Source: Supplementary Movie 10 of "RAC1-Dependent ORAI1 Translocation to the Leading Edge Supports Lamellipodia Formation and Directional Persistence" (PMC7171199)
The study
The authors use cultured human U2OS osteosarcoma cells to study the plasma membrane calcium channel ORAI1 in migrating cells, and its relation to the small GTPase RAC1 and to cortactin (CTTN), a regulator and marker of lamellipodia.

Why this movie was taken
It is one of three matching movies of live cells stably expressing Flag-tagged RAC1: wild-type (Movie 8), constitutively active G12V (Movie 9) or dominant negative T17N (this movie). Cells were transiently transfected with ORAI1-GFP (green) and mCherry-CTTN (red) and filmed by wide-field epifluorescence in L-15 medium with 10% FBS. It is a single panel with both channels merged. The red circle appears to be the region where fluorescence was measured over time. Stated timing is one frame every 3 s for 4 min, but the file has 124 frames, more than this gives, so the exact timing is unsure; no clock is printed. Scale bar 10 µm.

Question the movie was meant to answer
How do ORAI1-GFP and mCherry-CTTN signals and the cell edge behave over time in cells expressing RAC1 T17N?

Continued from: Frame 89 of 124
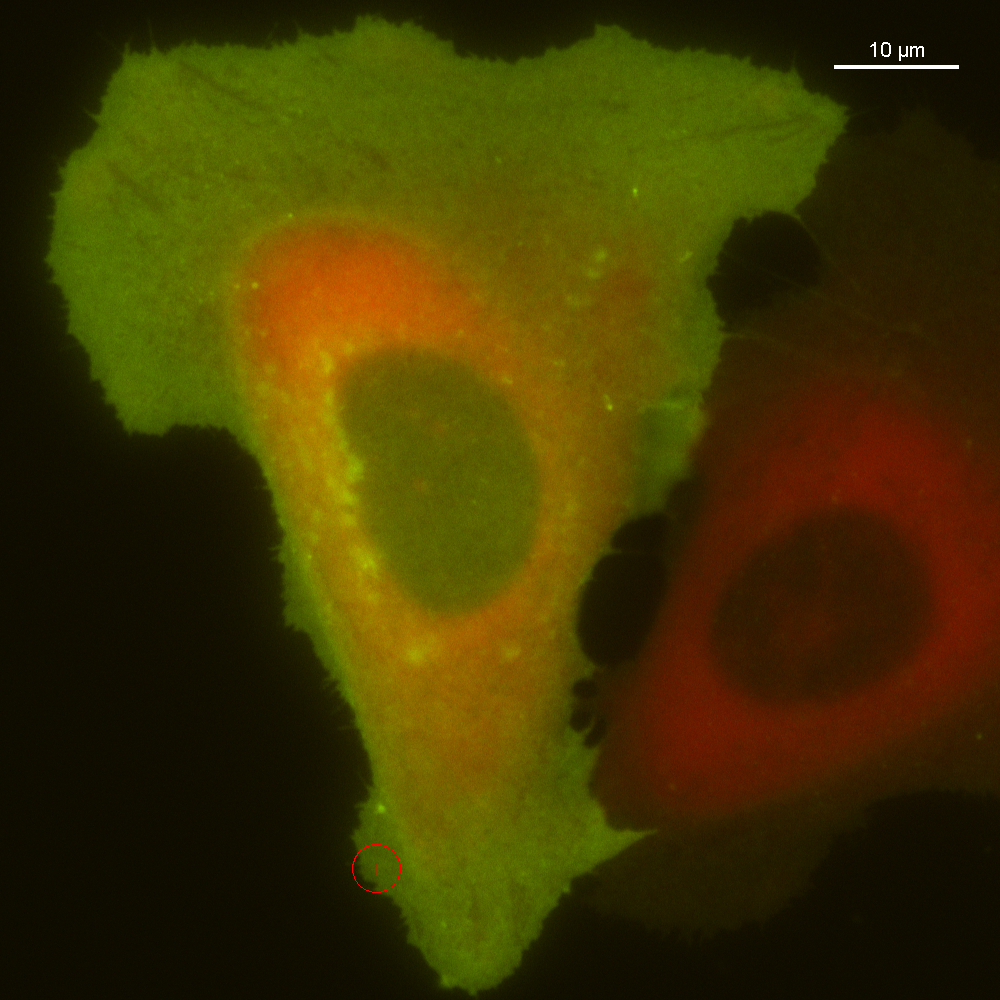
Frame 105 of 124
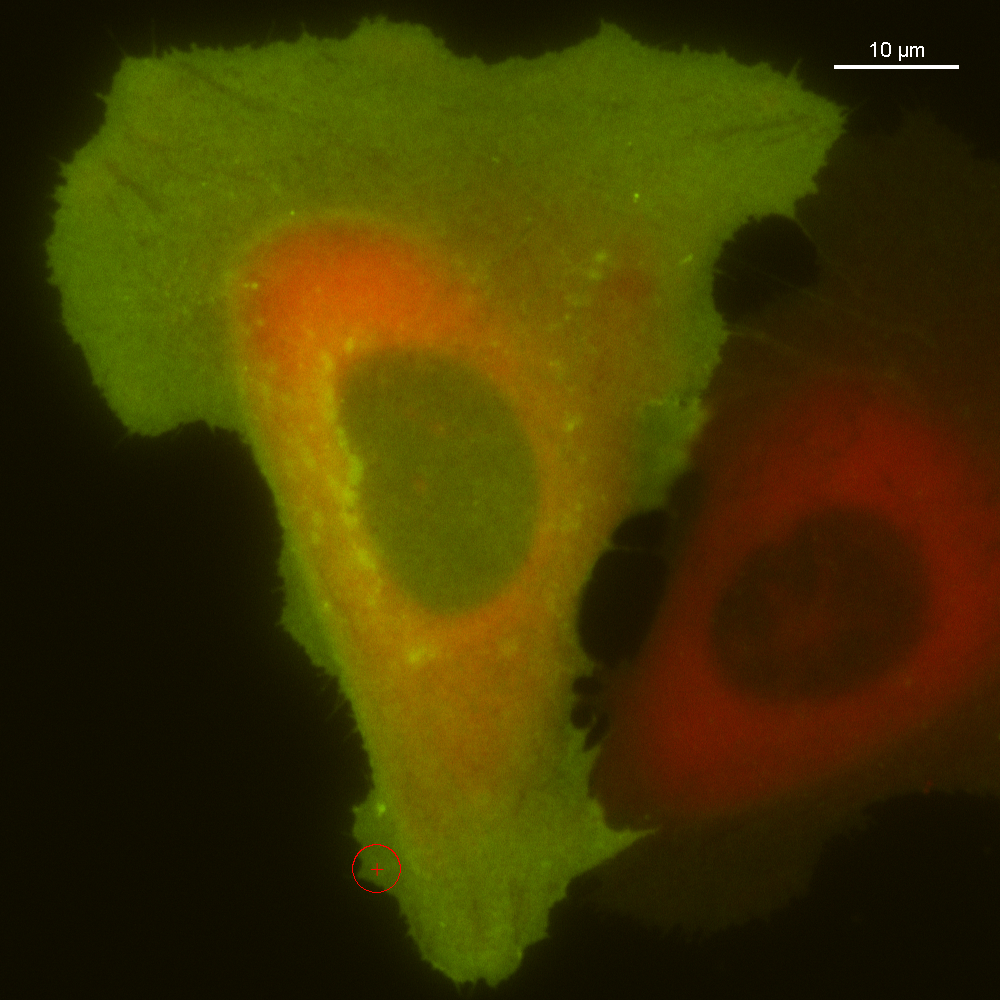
The cell's slow edge loss now reaches the tip of the narrow end, which had held while its sides drew in. The tip withdraws by up to about a micrometre and becomes blunter, while the side facing the neighbour fills out slightly. A couple of thin fibres stay behind where the tip had been, from about frame 97, as expected for retraction fibres still anchored to the substrate. Short, faint ORAI1-GFP ridges form along the withdrawing tip around frames 93 to 101, and none becomes an advance. Membrane is therefore probably buckling as the tip is pulled in, since no CTTN band marks a new lamellipodium.

Elsewhere the broad front and outer flank stay within about half a micrometre, while the thin fringe along the long side creeps out by up to about a micrometre. Local protrusion thus still occurs under T17N. The faint ORAI1-GFP line where the lamella meets the flap breaks into small dots, probably uneven overlap between the two lobes, and the measurement circle gains no ridge.

Inside, an ORAI1 punctum near the flap disappears and parts of the perinuclear pool dim, probably through transport or loss of focus. Two puncta in the lamella barely move, which fits tethered vesicles. The edge shows no lasting ORAI1 enrichment.

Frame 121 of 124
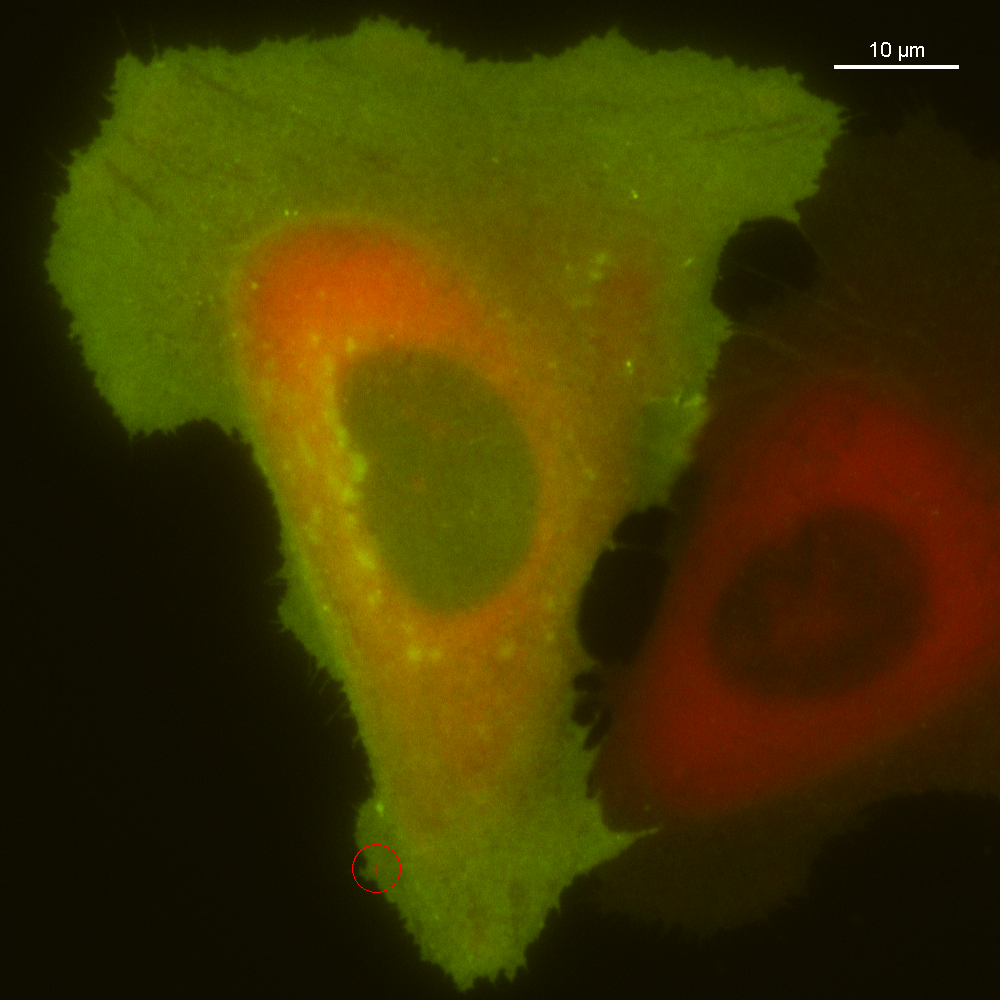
The cell keeps losing edge in small steps, now most clearly along the outer flank and at the narrow end. The flank draws in by up to about 0.7 µm, mostly toward the broad front, and becomes more serrated, while the narrow tip changes from blunt to pointed and jagged as membrane beside it withdraws. Both shapes probably reflect contractile pull on a margin held at scattered adhesions. The broad front as a whole barely moves. The measurement circle gains no ORAI1-GFP ridge, and its notch deepens until cell fills only about 70% of it.

At the seam between the lamella and the flap, the ORAI1-GFP dots brighten and join into a line without outward movement, so overlapping membrane probably folds again where the two lobes press together. A bright ORAI1 punctum appears near this seam, and a second joins one bordering the perinuclear cytoplasm, so vesicles still move or drift into focus.

CTTN still forms no edge band. This cell fits suppressed lamellipodia under T17N, but linking that to RAC1 needs the wild-type and G12V movies.

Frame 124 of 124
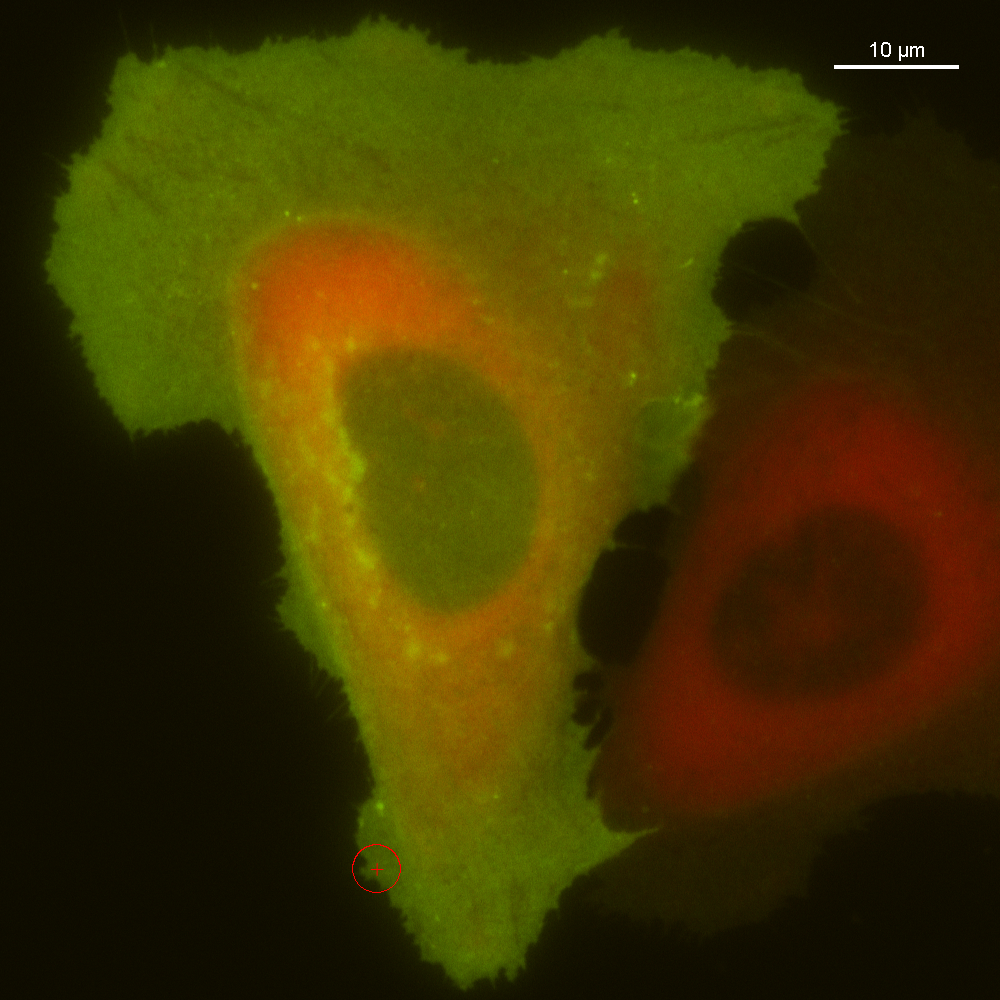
The cell ends the movie with its edge stalled while ORAI1 vesicles keep moving inside it. Over these last three steps the broad front, outer flank and narrow end shift by less than about 0.4 µm. The measurement circle still spans the notched margin with no ORAI1-GFP ridge, and the line at the seam between the lamella and the flap stays bright without advancing, so the overlap there persists. CTTN forms no edge band.

The ORAI1 punctum near the seam shifts by about a micrometre, and the pair bordering the perinuclear cytoplasm separates slightly. Motor-driven transport is likely, though focus drift or diffusion could contribute to such short displacements. None visibly delivers ORAI1 to the edge.

Across the movie, this T17N cell made brief ORAI1-bright folds, closed a gap between two of its own lobes and slowly withdrew its free margins, but made no sustained cortactin-rich lamellipodium. That fits limited RAC1-driven branched actin assembly. The folds kept about the lamella's mix of ORAI1 and CTTN, which leaves open whether both proteins are enriched together or merely follow doubled membrane.

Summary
RAC1-GTP normally drives WAVE and Arp2/3 to build branched actin at the cell edge, and cortactin marks that network. RAC1 T17N should sequester exchange factors and starve endogenous RAC1 of activation. Timing is uncertain: 124 frames last about 4 min at 2 s per frame or 6 min at 3 s, and a small brightness jump at frame 41 may hide a pause.

The cell kept a broad, thin lamella that hardly moved. ORAI1-GFP-bright folds, probably small ruffles, came and went: on the long side (frames 1–13), in the measurement circle (about 15–38), on the narrow end's opposite flank (about 17–33 and 41–49), on the outer flank (about 27–46) and beside the narrow tip (around 69–77 and 93–101). None fed a sustained advance. Toward the neighbour, the lamella and a flap of the same cell closed the gap between them, from about 6 µm² to a slit by frame 40 and shut by about 82. ORAI1 brightened where they met (peak near 57, faint by 81, brighter again by 121). The free margins lost up to about 1.5 µm overall, or more at the circle, leaving fine spikes. ORAI1 puncta kept moving throughout.

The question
In this cell, neither ORAI1-GFP nor mCherry-CTTN formed a continuous band, and no free margin advanced as a sustained lamellipodium. Along the broad front both signals were slightly lower than in the lamella behind (about 0.9 and 0.8 times). In the matching movies, one cell each, the front carried a continuous double band, up to about 2 (ORAI1) and 1.5 (CTTN) times the lamella in wild type and about 1.7 and 1.5 times in G12V. Those fronts also lost ground overall, so the missing band, not the stalled edge, is what separates this cell.

ORAI1-GFP brightened only in short folds and where the lobes met. In the folds CTTN rose too, in about the lamella's proportion, so they show no selective ORAI1 enrichment. In the measurement circle the ridge vanished by frame 38 and the margin then notched inward; cell filled all of the circle at first but only about two thirds at the end, so part of any falling trace is cell leaving the region.

The movie answers the descriptive question clearly for one cell. Attributing the difference to T17N needs more cells per genotype and the separate channels.

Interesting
1. The margin facing the neighbour moved outward by up to about 2 µm, and two lobes of the cell met there along a lasting seam, while free margins withdrew (frames 1, 40, 81 and 124). Contact may sustain residual protrusion, or the neighbour may pull. I am confident of the movement and closure, but not of the cause, nor whether the lobes abut or overlap. Isolated and touching T17N cells could be compared, with a RAC1 activity sensor and confocal sections through the seam.

2. One ORAI1 punctum just beside the measurement circle, toward the nucleus, stayed within about half a micrometre, while others travelled. It could be a tethered vesicle, an endocytic structure or an ER–plasma membrane contact. I am confident it stayed, but not what it is. TIRF with STIM1 and endosome markers, before and after store depletion, would distinguish these.

3. Spikes stood beside the circle from early on and became more conspicuous on the free margins by frames 81–124. They could be retraction fibres or RAC1-independent filopodia. I favour fibres, because many border withdrawing membrane and two were left in place as the narrow tip pulled back (frames 97–109). Labelling actin, adhesions and filopodial tips, with and without myosin inhibition, would test this.

